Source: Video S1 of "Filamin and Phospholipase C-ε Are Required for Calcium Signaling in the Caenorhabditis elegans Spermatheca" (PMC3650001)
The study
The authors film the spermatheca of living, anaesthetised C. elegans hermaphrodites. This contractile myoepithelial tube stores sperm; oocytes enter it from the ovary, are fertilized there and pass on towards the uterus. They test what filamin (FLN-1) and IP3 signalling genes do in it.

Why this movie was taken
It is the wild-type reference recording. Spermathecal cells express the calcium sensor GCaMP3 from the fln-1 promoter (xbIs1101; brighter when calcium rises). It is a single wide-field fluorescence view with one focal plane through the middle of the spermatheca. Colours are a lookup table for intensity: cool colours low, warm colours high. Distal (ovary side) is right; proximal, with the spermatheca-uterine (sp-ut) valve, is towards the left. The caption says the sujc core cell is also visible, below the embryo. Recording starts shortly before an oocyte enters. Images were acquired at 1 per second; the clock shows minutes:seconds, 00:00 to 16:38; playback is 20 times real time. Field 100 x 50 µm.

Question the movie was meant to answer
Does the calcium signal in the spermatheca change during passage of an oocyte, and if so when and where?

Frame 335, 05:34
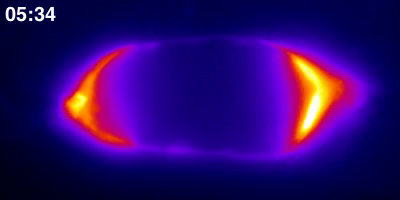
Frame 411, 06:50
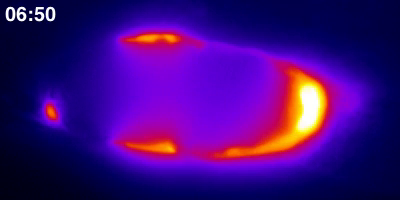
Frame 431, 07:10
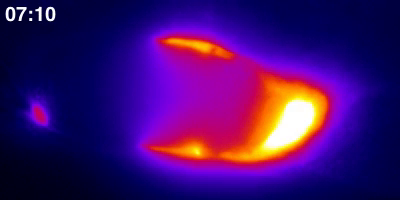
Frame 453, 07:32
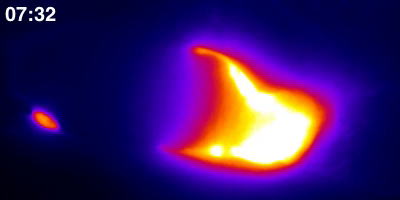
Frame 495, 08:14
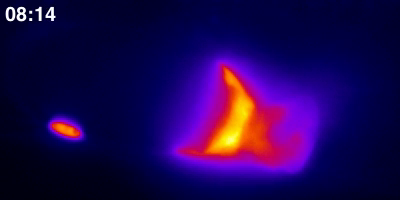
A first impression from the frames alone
The bag keeps shortening while calcium dips and then collapses. Seen: the lips slide toward a nearly fixed distal cap through the GCaMP3 dips at 06:46-06:56, 07:06-07:14 and 07:24-07:30, and still retract during the steep fall to 08:08. The shape change does not reverse with the calcium. Known: calcium promotes actomyosin contraction. Inference: a slow element (myosin phosphorylation, Rho signalling or cross-linked actin) may turn a fast pulse train into steady force, like a low-pass filter. Elastic recoil of stretched wall, or release of resistance as the embryo slips out, could give the same result without active tension.

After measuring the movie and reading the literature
Wall shortening continues through calcium dips, in surges
In one filmed worm, the sperm-storing tube kept shortening through three dips in calcium while expelling an embryo, but its speed rose after each of the three preceding calcium peaks, a link too thinly sampled to be called proven.

Two limits come first. The movie holds three usable pulses in one wild-type GCaMP exit, and none of the four other opened movies repeats that event. Tests linking wall speed to calcium give p from 0.009 to 0.19, most above 0.05.

The visible core holds. Both lips keep moving toward the distal end through 3 of 3 dips and the final fall without sliding back. The wording needs correcting: calcium in the dips is still more than twice its pre-ovulation display level, and most of the lip travel is done before the steep fall.

The reader's suggestion that shortening ignores the pulses is too strong. After 3 of 3 peaks the two-lip speed rises (0.23 to 0.48, 0.22 to 0.38, 0.16 to 0.29 um/s) and then drops, with a 2-6 s lag. Dips therefore coincide with fast or slowing motion. This meets half the reader's refutation criterion, a short lag, but not the other half, stopping. Synthetic constant-speed lips produce about a quarter of the modulation with the same lag sign; subtracting it leaves the surges but not significance.

Other movies give mixed support. In the wild-type GFP movie S2 both lips move in surges about 20 s apart and almost stop between them, but the rhythm is not significant and calcium is unseen. In S7 the lips advance on the falling side of pulses (12 and 11 of 14) and not on the rise (6 and 9 of 14), which suits a lag but has no artefact control; its earlier pulses show none. After calcium stops in S7, with the embryo still inside, the lips re-extend about 2 um over six minutes: slow relaxation in one filamin mutant.

Mechanism is untested. A tensed wall shortening against drag, with calcium adding delayed force, fits slightly better than slow integration, but the models are in-sample. Passive recoil remains possible: laser cutting elsewhere attributes most fibre tension to the oocyte. Rho and calcium acting in parallel is established.

The source paper already shows pulses and narrowing together (Fig 2A'), held width without calcium in Fig 6, and bursts matched to contractions in Fig 3. No wall speed or lag was found there. Bouffard 2019 was unreadable.

Verdict: non-reversal is real in this one exit and largely expected; pulse-timed surges are a lead, not a finding.

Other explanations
(1) Slow low-pass element, the reader's idea (about 20%). For: shortening through dips; after calcium stops in S7 (1 of 1) lips re-extend 1.6-2.6 um in 6 min while the distal end moves 0.5-0.8 um, i.e. slow relaxation. Against: leaky integrators fit slightly worse than a 4 s delay (0.717 at 6 s, 0.689 at 20 s, 0.63 at 60 s, versus 0.782); surges visible at about 18 s period. The models were not formally compared, and S7 is a filamin mutant.
(2) Passive recoil or embryo release only (about 20%). For: remaining length alone 59%; calcium term borderline; laser cutting in PMC11518831 attributes most fibre tension to the oocyte, with no significant effect of nmy-1 or plc-1 depletion. Against: surges after 3 of 3 peaks; nmy-1(RNAi) and fln-1 retain embryos with open valves (Fig 7).
(3) Tracking bias or body movement produces the surges (about 10%). For: synthetic bias has the same sign; S2 lip speed correlates 0.38-0.47 with a distal blob. Against: surges survive bias subtraction in size; lips agree r=0.74; the distal edge moves about 1 um in the window.

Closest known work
Nearest opened: PMC3650001 (source; passages and Figs 2, 3, 6, 7). Same: pulses with constriction, bursts matched to contractions. Left as new: wall speed per pulse, its lag, and behaviour in dips - only for 3 pulses in 1 animal.
PMC7444582 (opened, passages): calcium/MLCK-1 and Rho/ROCK both raise myosin activity; entry, dwell and exit times; no wall speed per pulse in passages read.
PMC11518831 (opened, passages): laser cutting; oocyte presence dominates tension, spv-1 depletion raises it. Close to the reader's proposed test, but not during a calcium dip.
PMC6473838 review (opened, passages): two-pathway model.
PMC6589790, Bouffard 2019: not in the open collection; could already hold this, unread.
PMC4445457 (abstract opening only): ratcheted and unratcheted pulses in fly tissue.

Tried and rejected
Against my own reading: phase tests mostly above 0.05; S2 rhythm p=0.24; S2 lips nearly stop or slip back between surges; S7 advance on calcium rise only 6 and 9 of 14, so my earlier 'in phase, r=0.6' is withdrawn; S7 600-1000 s no locking; sujc cell gives lag 0 and nothing after pulse 3; lower node gives best lag about 0-2 s, r=0.38; half-height edges give weak lag correlation for the upper lip (0.29) and 0.55 for the lower.
Rejected methods: absolute edges; half-height upper edge before 420 s; node after 440 s; 'top background' as reference (followed lip glow); S8 registration (quality down to 0.07); upper-lip S7 registration against a fixed reference (jumps; redone frame to frame); S7 blank background box (failed).
Not possible here: 1 s steps, myosin imaging, laser cutting, unclipped intensity, more wild-type exits.

